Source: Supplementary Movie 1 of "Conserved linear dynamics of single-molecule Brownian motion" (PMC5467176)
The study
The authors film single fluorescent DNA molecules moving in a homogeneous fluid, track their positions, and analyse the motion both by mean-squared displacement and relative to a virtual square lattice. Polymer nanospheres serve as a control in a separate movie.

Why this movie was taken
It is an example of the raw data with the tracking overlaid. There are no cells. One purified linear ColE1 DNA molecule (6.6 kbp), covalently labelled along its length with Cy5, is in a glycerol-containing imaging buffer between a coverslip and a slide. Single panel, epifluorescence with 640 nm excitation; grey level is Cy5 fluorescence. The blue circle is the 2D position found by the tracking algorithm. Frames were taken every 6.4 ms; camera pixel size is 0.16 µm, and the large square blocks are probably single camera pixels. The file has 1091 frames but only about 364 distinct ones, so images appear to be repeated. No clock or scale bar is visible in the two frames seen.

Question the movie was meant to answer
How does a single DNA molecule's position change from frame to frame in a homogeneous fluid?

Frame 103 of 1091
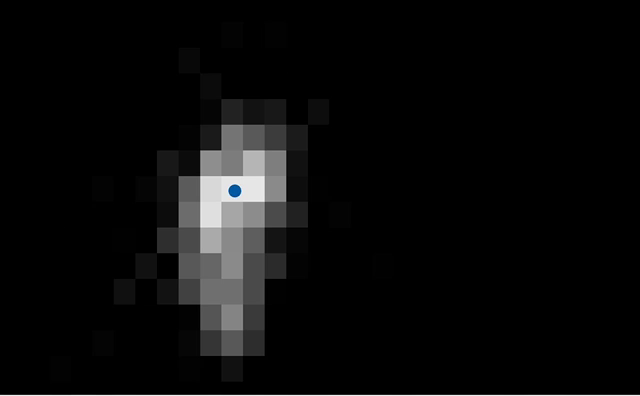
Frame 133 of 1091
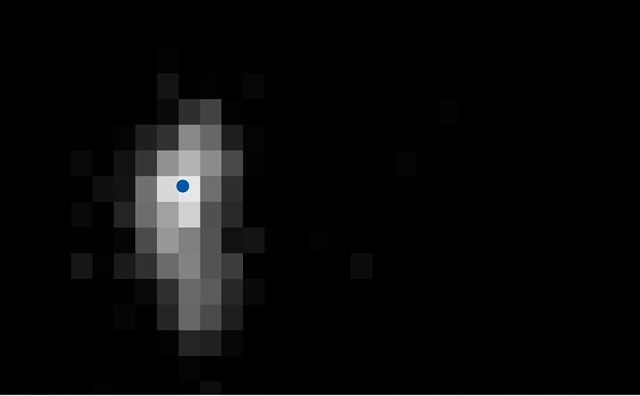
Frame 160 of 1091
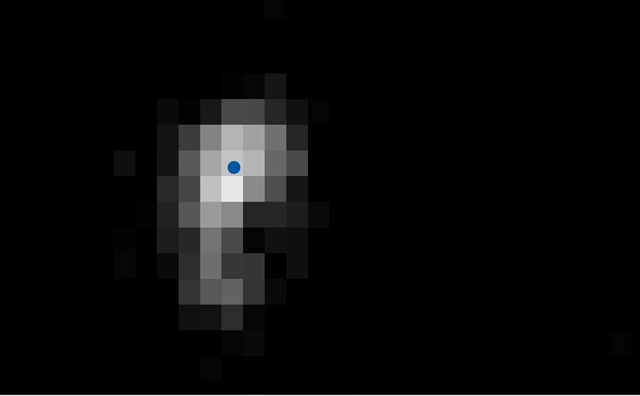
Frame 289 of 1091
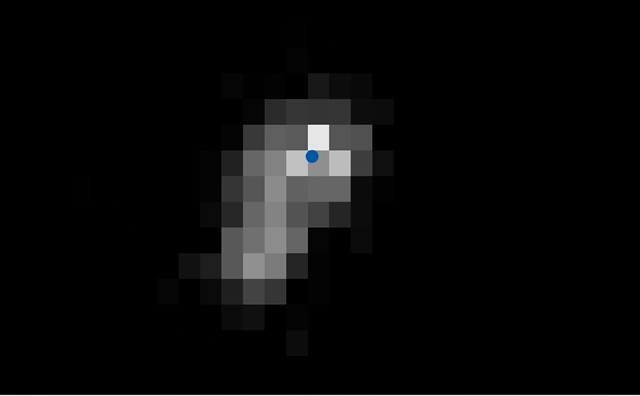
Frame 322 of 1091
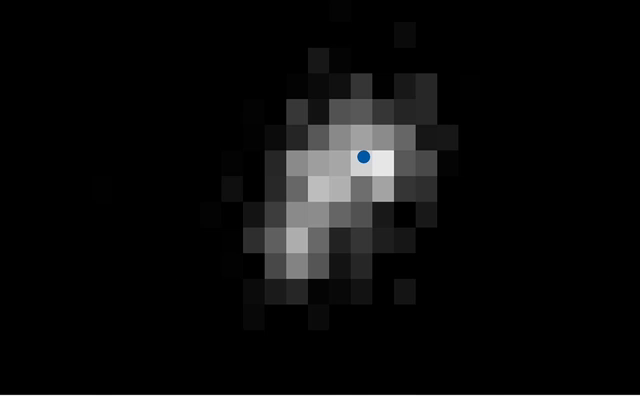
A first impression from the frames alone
DNA stays far more extended than a relaxed 6.6-kbp coil for most of the movie. Frames: from about frame 63 to 747 the Cy5 forms a dense end with a dimmer tail reaching roughly 0.5-0.9 µm. The spread along the axis, measured earlier, is about 0.3 µm, against about 0.12 µm in the later compact state. Knowledge: a relaxed linear ColE1 coil has a radius of gyration near 0.2 µm and should lose a stretched shape in about 0.1 s or less, even after allowing for glycerol. Inference: something keeps the chain open, such as weak shear, a joined second molecule, a partly denatured or surface-interacting segment, or local extension that a point-particle tracking analysis ignores.

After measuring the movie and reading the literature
Example DNA molecule stays stretched for five seconds
The one DNA molecule shown as the paper's example (1 of 1 filmed) looks about twice as long as a relaxed 6,600-base-pair chain should and keeps a bright head and dim tail for nearly five seconds, which a freely flexing chain does not do in simulation; why it does so is untested.

The cause could not be tested: every frame is rescaled, so molecules cannot be counted by brightness, and there is only one DNA movie. What follows concerns 1 of 1 molecules.

A flexible DNA chain in still liquid should keep changing shape. Linear ColE1, 6.6 kbp, has a radius of gyration near 0.19 um, so it should usually look like a slightly blurred spot. The paper's example instead shows a bright head and dimmer tail for most of seven seconds.

That is really there. After undoing a 1.19-fold display stretch, the long-axis spread is 0.30-0.32 um from the start to frame 747, then falls to 0.19 um by frames 950-1040. Head and tail sit 0.6 um apart, the tail with about a third of the light. It exceeds 0.25 um in 97% of frames 63-747, with brief dips. A nanosphere never exceeds 0.19 um, though it is another colour. Frames are distinct and numbered as in the supplement, so this lasts nearly 5 s.

Simulated 6.6-kbp chains, measured identically, have a median of 0.14 um and exceed 0.30 um in under 1% of shapes. In 200 simulated 4.4-s movies, including the paper's 0.34-s relaxation time and extra blur, none matched the size, occupancy or axis memory. The same group's 144 ms for 42-kbp DNA implies, by scaling, about 50 ms at most here.

Shear is unlikely, because it would sweep the molecule along much faster than seen. I favour a stiff or cross-linked clump of several molecules, but at only 40%. Against it, flexible multimers also failed: even ~26-kbp chains matched the mean size in 3 of 80 movies and the axis memory in none. Diffusion is no faster along the axis than across it, and no faster when the object looks compact, so neither a simple rod nor true compaction is supported. A stiffened monomer and optics stay open. Slower diffusion than the ensemble (0.10 versus 0.17 um2/s) fits a larger object but is one molecule.

The phenomenon itself is in the source. Fig. 2a shows it. Supplementary Note 1 tracks both maxima and keeps the brighter, and Fig. B1 finds centre-of-mass steps nearly equal. A reviewer noted the persistent axis and the authors agreed. What I did not find is any comparison with expected size and lifetime, or any mention of multimers. Those numbers are all that is new. They are a caution about the example, not a result about the other molecules.

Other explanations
1. One monomer held open by local stiffening, denaturation or linker/dye contacts (about 25%). For: 2.2-um contour easily spans 0.6 um; about one label per 10-30 bp. Against: persistence length 80 nm gives >0.30 um in only 0.9% of conformations; the authors argue the label does not alter structure. Not excluded.
2. Optics: defocus, coma, out-of-focus DNA (about 15%). For: tail keeps to one quadrant; rotation suspiciously slow; authors ascribe tail loss to leaving the view; beads are another colour and 70% glycerol, so an imperfect control. Against: axis swings ~80 deg, separation changes while tail share holds; defocused beads stay round; extra symmetric blur of 0.165 um does not help (0 of 40).
3. Ordinary thermal anisotropy of a coil, as in the review exchange (about 5%). Against: 0 of 200 movies. The simulated dynamics are a Gaussian mode model without excluded volume, so not zero.
4. Shear stretching (<3%), inferred: stretching a coil of relaxation time 0.34 s or less needs >~3 per s, i.e. microns per second a micron from the wall; net drift is 2.0 um across and 0.6 um vertically in 4.4 s, within diffusion. Surface tether (<2%): the head roams ~2 um.
Remaining ~10%: unknown.
Late shortening is open: contraction, tipping toward z, or tail leaving focus.

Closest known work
PMC5467176 (opened, source): same molecule; persistent elongation noted by reviewer and accepted by authors. Left as new: only the numbers showing that size plus lifetime do not fit a free flexible monomer. PMC4205855 (opened), nearest independent paper, same group: YOYO-I linear ColE1, Rg 0.21 um, D 1.61 um2/s; relaxation 144 ms for linear 42-kbp Charomid, lambda ~200 ms. Same method and DNA; differs in dye and no glycerol; no persistently stretched ColE1 in the passages read. PMC12012879 (not opened, abstract): plasmid multimers are appreciable in some E. coli strains. PMC6269522 (not opened, abstract): entangled, not dilute, polymer dynamics.

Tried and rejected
Vertical display stretch: corrected, elongation remains. Threshold: at 10%, frames 63-747 give 0.33-0.35 um, same pattern. Repeated frames: not found. Background as brightness ruler: clipped, unusable. Rod-like diffusion: along/across 0.114/0.104, 0.096/0.113, 0.077/0.111 um2/s at 0.026, 0.051, 0.102 s; no along-axis advantage. Head-first drift 0.37 um/s: under 2 s.e., dropped. Faster diffusion when compact: opposite or none, 0.065-0.075 versus ~0.10. Flexible multimer: fails.

